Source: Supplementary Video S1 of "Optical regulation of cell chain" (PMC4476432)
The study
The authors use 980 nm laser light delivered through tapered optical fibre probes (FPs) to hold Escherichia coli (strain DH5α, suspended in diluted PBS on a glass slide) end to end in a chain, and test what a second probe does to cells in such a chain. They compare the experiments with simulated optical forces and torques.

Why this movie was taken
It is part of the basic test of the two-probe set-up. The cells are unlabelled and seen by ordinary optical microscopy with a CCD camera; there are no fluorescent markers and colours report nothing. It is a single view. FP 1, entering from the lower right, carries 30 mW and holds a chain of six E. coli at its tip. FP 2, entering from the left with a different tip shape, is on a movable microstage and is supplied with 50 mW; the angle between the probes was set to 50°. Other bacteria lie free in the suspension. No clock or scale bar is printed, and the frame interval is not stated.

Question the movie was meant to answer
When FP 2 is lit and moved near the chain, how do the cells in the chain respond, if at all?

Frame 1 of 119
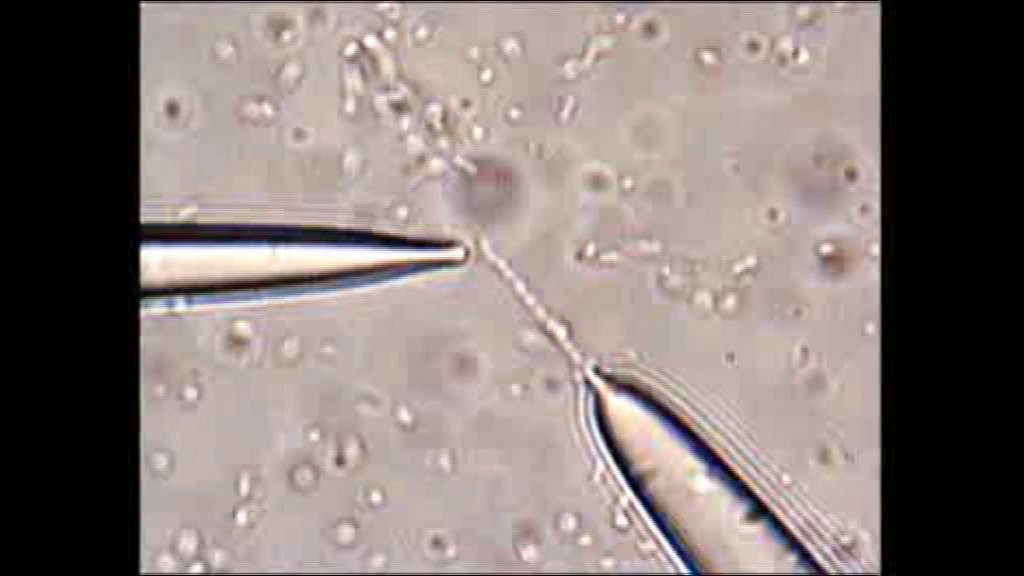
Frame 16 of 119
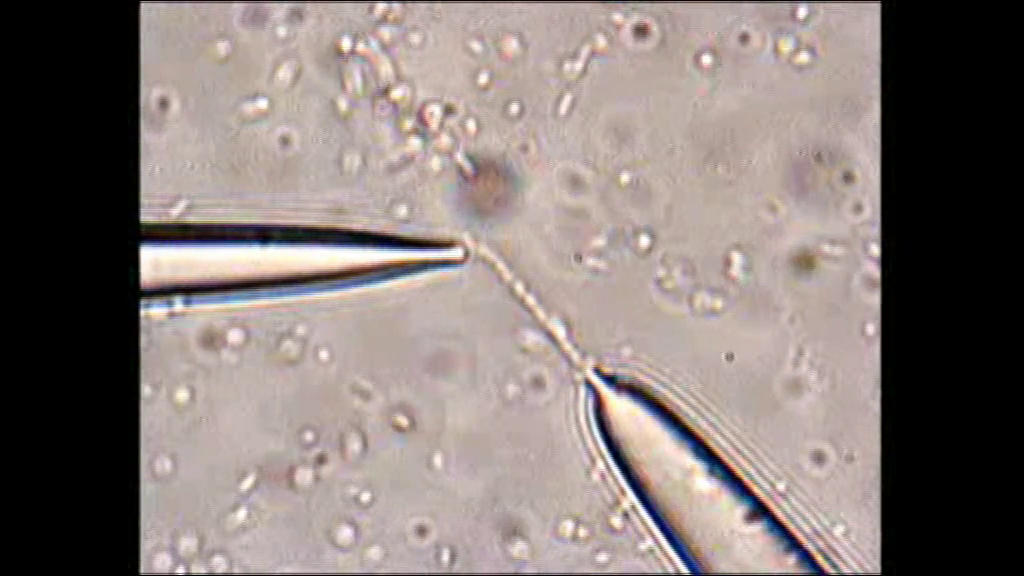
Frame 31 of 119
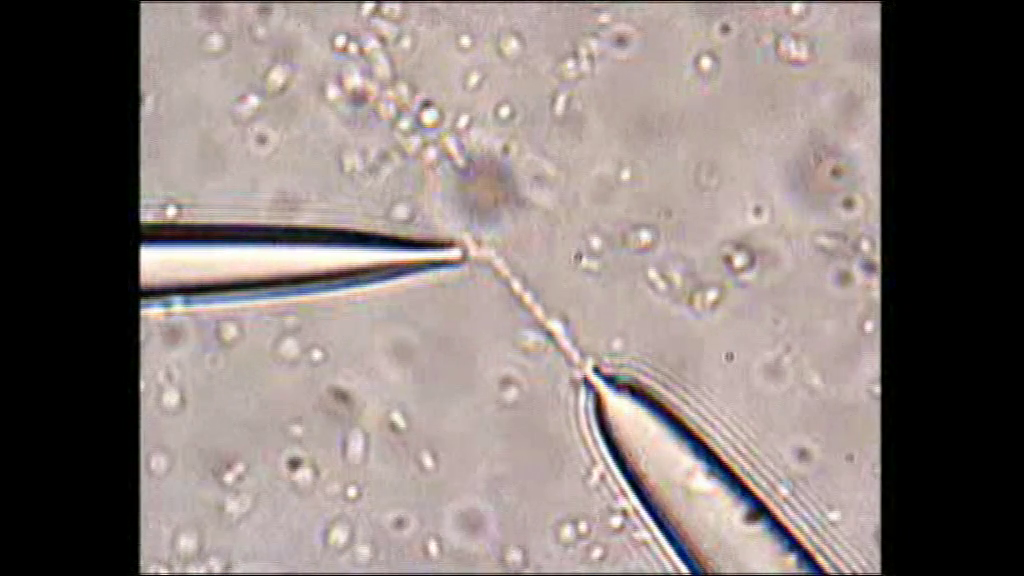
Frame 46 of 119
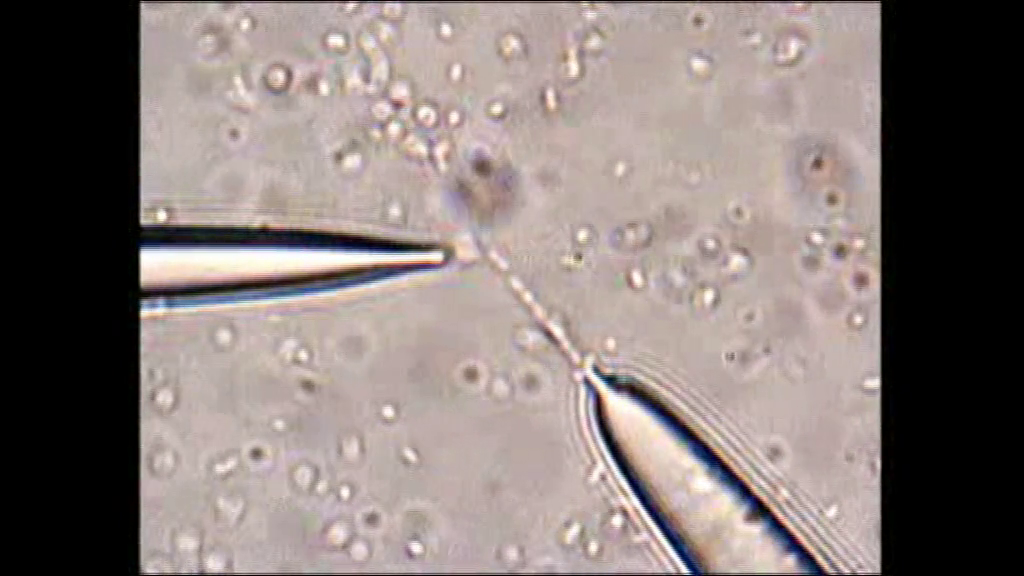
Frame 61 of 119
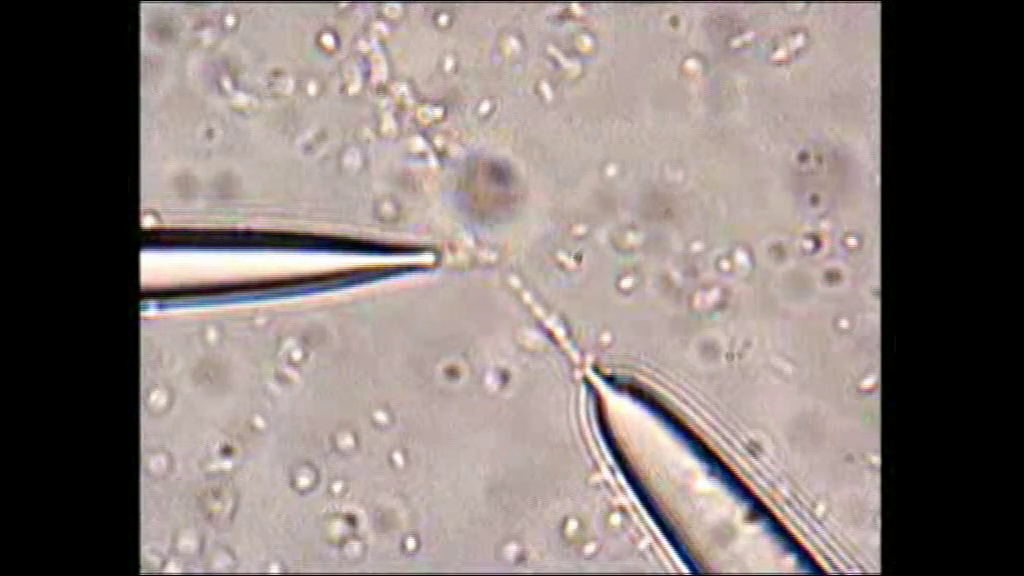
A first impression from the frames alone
The background drift is sheared: cells at different focus move at very different speeds. In the close-ups, a dark-centred, ringed cell above FP 2's shaft travels several cell lengths back along FP 2 by about frame 92, already moving about one cell length by frame 27. The pale round body near the taper scarcely moves over those first 27 frames and shifts only about one cell length in all. Dark-centred and bright cells usually lie on opposite sides of focus (established), so a flow that varies with depth is likely (inference). This matters because drag on the chain cannot be read from free cells at other depths, and the notes' single figure of more than one cell length hides that range. The drift also begins before FP 2 withdraws, so withdrawal alone does not cause it. Evaporation, stage creep or heating of water by 980 nm light are candidates.

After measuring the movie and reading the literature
Dark-ringed bacteria drift faster than bright neighbours
While a second light-guiding fibre pulls one bacterium off a chain, the tracked free bacteria drift left, and 13 that look dark-centred and ringed go about three times faster than 33 bright ones, probably because they lie at a different depth in a flowing liquid, although depth was not measured.

Untested first: nobody measured depth here, there is no laser-off recording, and neither can be recovered from the files. What follows shows unequal drift; depth as its cause is inferred.

The first reader's comparison holds. The dark-centred, ringed cell above FP 2 travels 138 pixels left (about seven cell lengths) by frame 92; the pale ringed body near the taper is still until frame 27 and moves 27 pixels in all.

Across the field, 13 of 13 dark-centred cells with a complete bright ring and 33 of 33 bright-centred cells move left, with medians -1.27 and -0.43 px/frame (p=0.0003). The dark cell beats its bright neighbours in 11 of 13 cases. A looser sort found no difference (p=0.18), because dark rims beside bright rods were counted as dark cells; I tightened the rule after seeing this. The stricter result survives all 12 threshold settings. It is present in frames 1-27, with FP 2 nearly still (p=0.0014). FP 1's steadiness excludes camera shift.

The classes rise and fall together (r=0.91), as one passing flow sampled at two depths would, and bright-field contrast of transparent objects inverts through focus (PMC3928359). Against a clean depth reading, ring size does not predict speed among the 13 dark cells.

FP 2's withdrawal is not the main driver in this movie: drift precedes it, reaches far to the right and fades during late fast withdrawal. It adds local drag, and in S2 may dominate (r=0.88). Laser heating is unlikely, since S3 has almost no drift with FP 1 lit and 980 nm is described as barely heating (PMC5662569). Handling flow or evaporation remain, unseparated.

Repeats are poor. S2 agrees weakly (6 v 11 cells, p=0.02; 3 of 5 local comparisons; 4 of 12 settings not significant), and S3 shows no difference in any segment. The claim is limited to this run.

The paper never mentions flow; Fig. 3 shows free cells shifting unremarked. Fig. 4b gives optical forces of 1.3-3.6 pN on cell 6. Stokes drag at a few um/s is about 0.03 pN, so this flow cannot matter much for the removal. Nearest known is E. coli flow reversing with focal depth at a heated fibre tip (PMC8367256). The finding is real but ordinary: a caution about reading flow from free cells at other focus levels.

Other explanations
1. Fluid dragged by FP 2 alone: about 10%. Against: drift in frames 1-27 with FP 2 nearly still (9/9 dark cells left), drift right of x=600, peak at frames 41-50 and decline in 81-90 when FP 2 withdraws fast. For a local share: the pale body by the taper moves with FP 2, and S2 dark cells follow FP 2 (r=0.88 over 7 windows), so in S2 FP 2 may be the main driver.
2. 980 nm heating as main cause: about 5%. Against: S3 with FP 1 lit has almost no drift; S1 drift fades while FP 1 stays lit; PMC5662569 treats 980 nm as barely heating beside 1480 nm. Not excluded: no laser-off control.
3. Some bright cells slowed by touching glass or sticking: about 30% as a contributor (overlaps with the best explanation). In S1 33/33 bright cells move left, but in S2 only 3 of 11 do and several are near zero.
4. Different kinds of object, e.g. dark ones larger or not cells: about 5%; passive particles at one depth would still move with the same flow.
5. Swimming: under 3%; parallel motion, common time course.
6. Tracking error or selection of the strict class: about 3%; robust over 12 settings, named cells seen by eye.
7. Evaporation or residual handling flow as driver: likeliest by elimination, inferred only.

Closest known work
Nearest, opened at passages: PMC8367256, E. coli around a fibre tip, flow direction reversing as the focal plane depth is changed, in-plane velocities mapped. Same: depth-dependent transport of E. coli near a fibre. Differs: strong plasmonic heating, deliberate refocusing. Left as new: only that one 980 nm fibre-probe run (of three) carries such a drift unreported.
PMC5662569 (opened at passages): tapered fibre in a droplet, 1480 nm convection as the tool; 980 nm barely heats.
PMC3928359 (opened at passages): bright-field contrast inversion through focus, E. coli imaged; no flow.
Not opened: PMC8618690, PMC5018722, PMC5428518 (droplet flows); PMC3104330, PMC9421390 (depth or 3D tracking).
Search covered titles and abstracts of the open set only.

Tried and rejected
Loose dark/bright sort: no difference (p=0.18), rejected because most 'dark' spots were rims of bright rods. Large grey discs near (485,187) and (830,175) recur at the same image position in all three movies: dirt in the optics; the slow pale body is a different object. Template tracking of the discs failed (one locked onto FP 2) and was discarded. Hand-seeded tracks of dark A after frame 27 and pale E jumped to neighbours, not used. Ring radius as depth scale: no relation. Flow as help in removing cell 6: too weak beside the force in Fig. 4b. Failed or silent runs: checks.

